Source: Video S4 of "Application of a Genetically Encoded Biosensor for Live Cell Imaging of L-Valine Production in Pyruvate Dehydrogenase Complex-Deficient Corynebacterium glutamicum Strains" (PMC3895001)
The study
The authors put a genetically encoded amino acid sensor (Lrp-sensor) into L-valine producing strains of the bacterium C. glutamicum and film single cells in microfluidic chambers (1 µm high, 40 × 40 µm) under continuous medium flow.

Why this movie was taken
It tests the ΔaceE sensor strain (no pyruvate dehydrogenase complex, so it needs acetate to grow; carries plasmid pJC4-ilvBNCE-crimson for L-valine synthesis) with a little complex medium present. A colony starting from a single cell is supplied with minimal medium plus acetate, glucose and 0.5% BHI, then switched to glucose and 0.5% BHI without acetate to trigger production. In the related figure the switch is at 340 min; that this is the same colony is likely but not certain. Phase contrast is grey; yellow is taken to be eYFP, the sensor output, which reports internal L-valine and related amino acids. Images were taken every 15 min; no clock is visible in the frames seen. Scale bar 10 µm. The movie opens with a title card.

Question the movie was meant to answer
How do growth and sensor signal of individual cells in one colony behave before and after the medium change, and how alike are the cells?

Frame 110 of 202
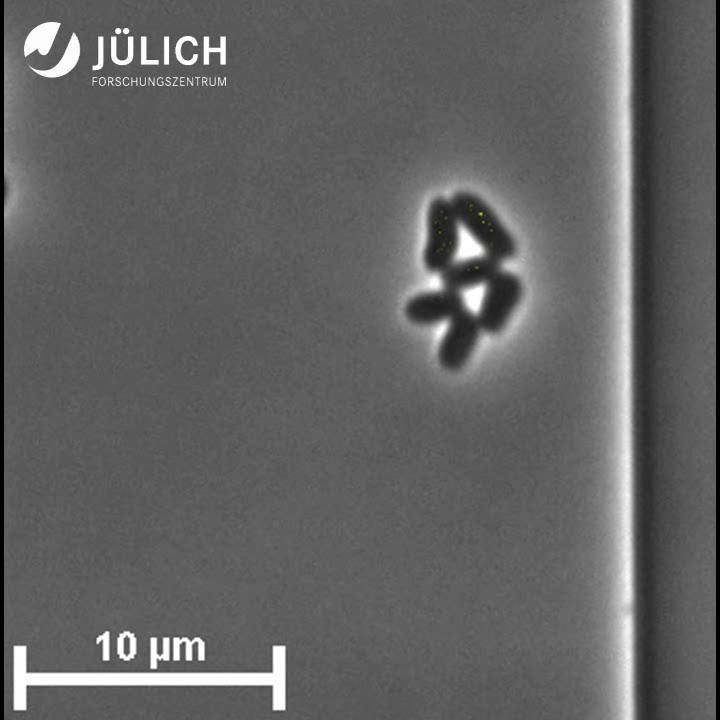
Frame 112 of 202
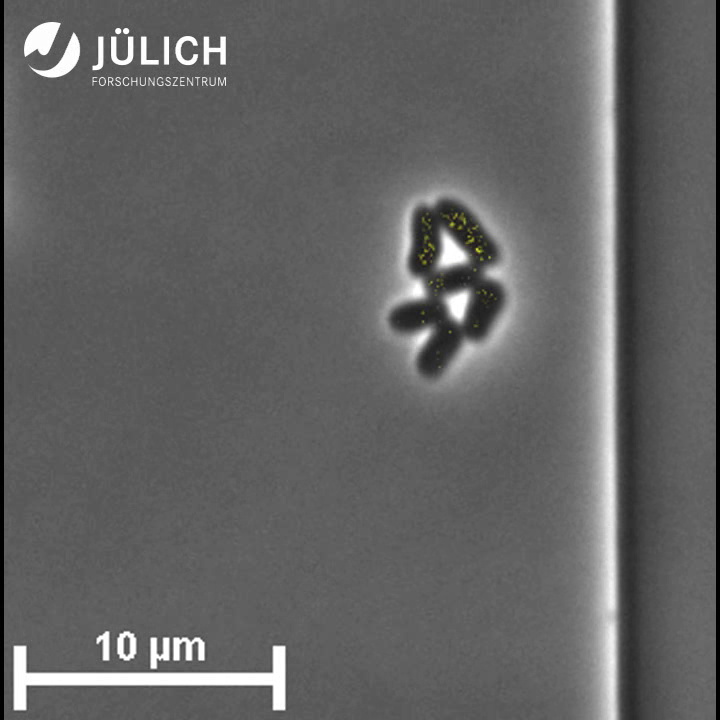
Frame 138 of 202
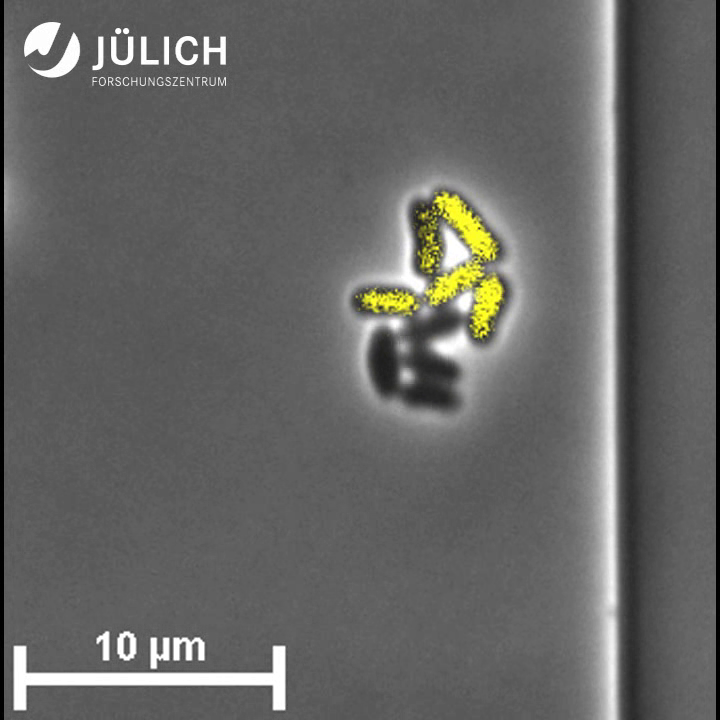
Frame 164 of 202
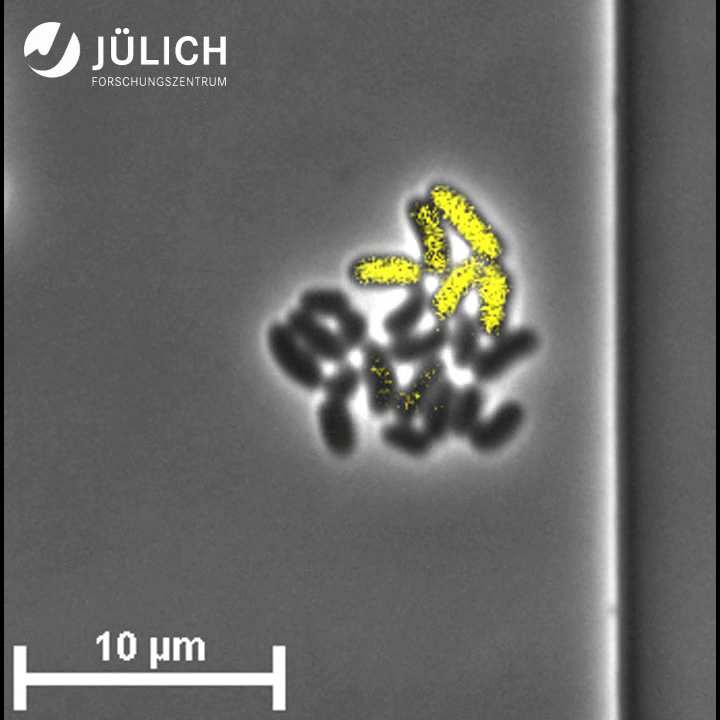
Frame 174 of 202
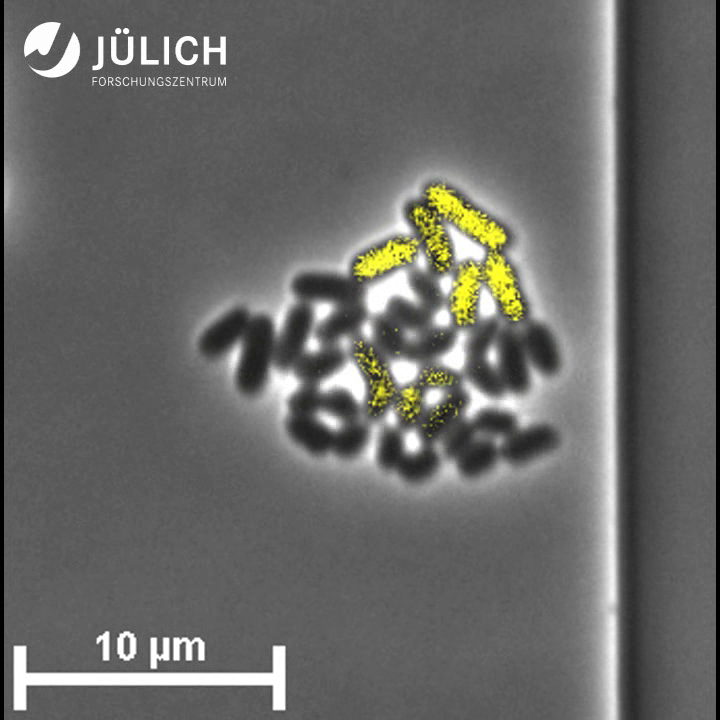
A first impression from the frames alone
One division yields sisters with opposite fates: one becomes a bright, near-arrested producer, the other founds a dark, fast lineage. Seen: the two sisters are dark or nearly dark at 110-115. By 121-138 the left sister fills with eYFP and stops dividing, while the lower sister has become about four dark cells; its lineage exceeds 80 cells by 202. Known: ΔaceE cells lack the main route from pyruvate to acetyl-CoA, so sustained growth without supplied acetate is unexpected. Inference: the deciding difference arose or was unmasked around this one division. Unequal inheritance of the ilvBNCE plasmid would fit, since a low-copy daughter would have spare pyruvate, less burden and less valine. Other options are a suppressor, a metabolic switch to BHI, or a contaminant-like revertant. A mutation fixed in the mother should have affected both sisters unless its expression lagged, so asymmetric partition at division deserves a test.

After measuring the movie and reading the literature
Sister bacteria split: one arrests, one multiplies
When acetate is withdrawn, one bacterium's two daughters part ways, one filling with sensor signal and ceasing to divide while the other founds a fast-growing, mostly dark lineage; the paper already draws this split in its lineage tree, and the movie cannot show whether unequal plasmid inheritance caused it.

The test that would decide the cause, crimson in both sisters, cannot be run: no movie displays that marker. What follows is one division in one colony.

The event is real. The long lower-left cell is intact in the last growth-phase image and divided in the first production image. Of the six cells then present, one proliferated. Its left sister filled with sensor signal, lengthened by about a third and stopped without dividing. The lower sister stayed dark, divided within about five images, and founded nearly all later growth. Growth and arrest are visible in phase contrast, so the yellow display threshold did not create the split, though it hides weak early signal.

Two measurements qualify the first reader. The lineage is not fixed: from about frame 156 interior descendants turn yellow, and several saturate. Permanent plasmid loss or a suppressor would not predict that; partial plasmid inequality or valine uptake could allow it. Second, the mother's area rose faster before the switch than that of the other three cells (0.030 against 0.009 to 0.016 per image), hinting that not all the difference arose at division. But her length slope barely exceeds that of her own sister, whose daughters both arrested. This is only a hint.

The split recurs in one of three colonies with growers in Video S5: in colony 5 one sister brightens while the other darkens and founds a dark lineage. Colony 6 is graded and colony 4 shows no split. In sampled frames of the two movies without BHI I saw no such lineage.

The best account, at about 60%, is the authors' own kind: a non-genetic choice between growth on the complex supplement and arrest with valine accumulation, through energetic state or transporter feedback. They report growers in about half of colonies, in all producing strains with BHI, and without the sensor. This mechanism is untested, and the graded colony counts against a sharp switch. Unequal plasmid inheritance stays possible at about 15%; sensor and plasmid signals correlate in another strain (r = 0.73).

The finding is already in print. Figure 5B draws this exact division near 385 min, and the text describes sisters with different fates and late-switching descendants. Related E. coli work covers a metabolic split after carbon shifts (PMC4299493) and rapid divergence of sister fates (PMC5559607). Only the weak pre-switch hint is left as new, so interest is low.

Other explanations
1. Unequal inheritance of the ilvBNCE-crimson plasmid, ~15%. For: eYFP correlates with crimson, r = 0.73, and the split falls at a division. Against: descendants of the dark founder become strongly yellow, which complete plasmid loss does not predict (low but recovering copy number or valine uptake would allow it); growers are reported with BHI. Crimson is not shown in any movie; the correlation may reflect metabolic activity.
2. eYFP dilution by growth, ~10% as a full account. For: in S5 colony 5 the outer sister dims after division. Against: explains darkness, not why one sister arrests.
3. Suppressor mutation, ~3%. Against: ~50% of colonies; descendants later turn yellow; an aceE deletion cannot simply revert.
4. Contaminant, <1%. Against: the cells are continuous from the founder, save the title-card gap at 97-109.
5. Position or nutrient access, ~5% alone: late bright cells are interior and the fast founder is at the free edge; untested.
About 6% is left for other causes.
Display artefact: excluded for the split itself, since growth and division are seen in phase contrast.

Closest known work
Nearest: PMC3895001 (source, opened): same event, same colony. Left as new: only an unconfirmed hint about the mother's pre-switch growth (4 cells), and an untested plasmid idea.
PMC4299493 (Kotte 2014, opened at passages): isogenic E. coli split into growing and dormant cells after a glucose-to-gluconeogenic shift, set by metabolic flux, suppressors excluded. Same: carbon shift, two growth states. Differs: organism, wild-type metabolism, no valine sensor; sister lineages not seen in the passages read.
PMC5559607 (Govers 2017, opened at passages): E. coli sister fates go from similar to uncorrelated within the first decile of the cell cycle, heat challenge. Same: rapid divergence of isogenic sisters. Differs: heat survival, not nutrient-driven arrest.
Searches on plasmid partition in C. glutamicum and aceE growth without acetate gave no closer title or opening; those hits were not opened.

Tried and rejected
A first segmentation on dark pixels alone broke up once yellow appeared (frames 110 on), so I used dark-or-yellow masks for the production phase. Dark-area growth before frame 124 is contaminated by the yellowing founders and was not used. A row-profile of S5 colony 5 mixes neighbouring cells, so I rely on the enlarged frames. No movie shows crimson, so plasmid inheritance could not be tested. Full reversibility was dropped: no bright arrested cell was seen to found a growing dark lineage. The pre-switch difference of the mother was cut to a hint because the length measure supports it weakly.

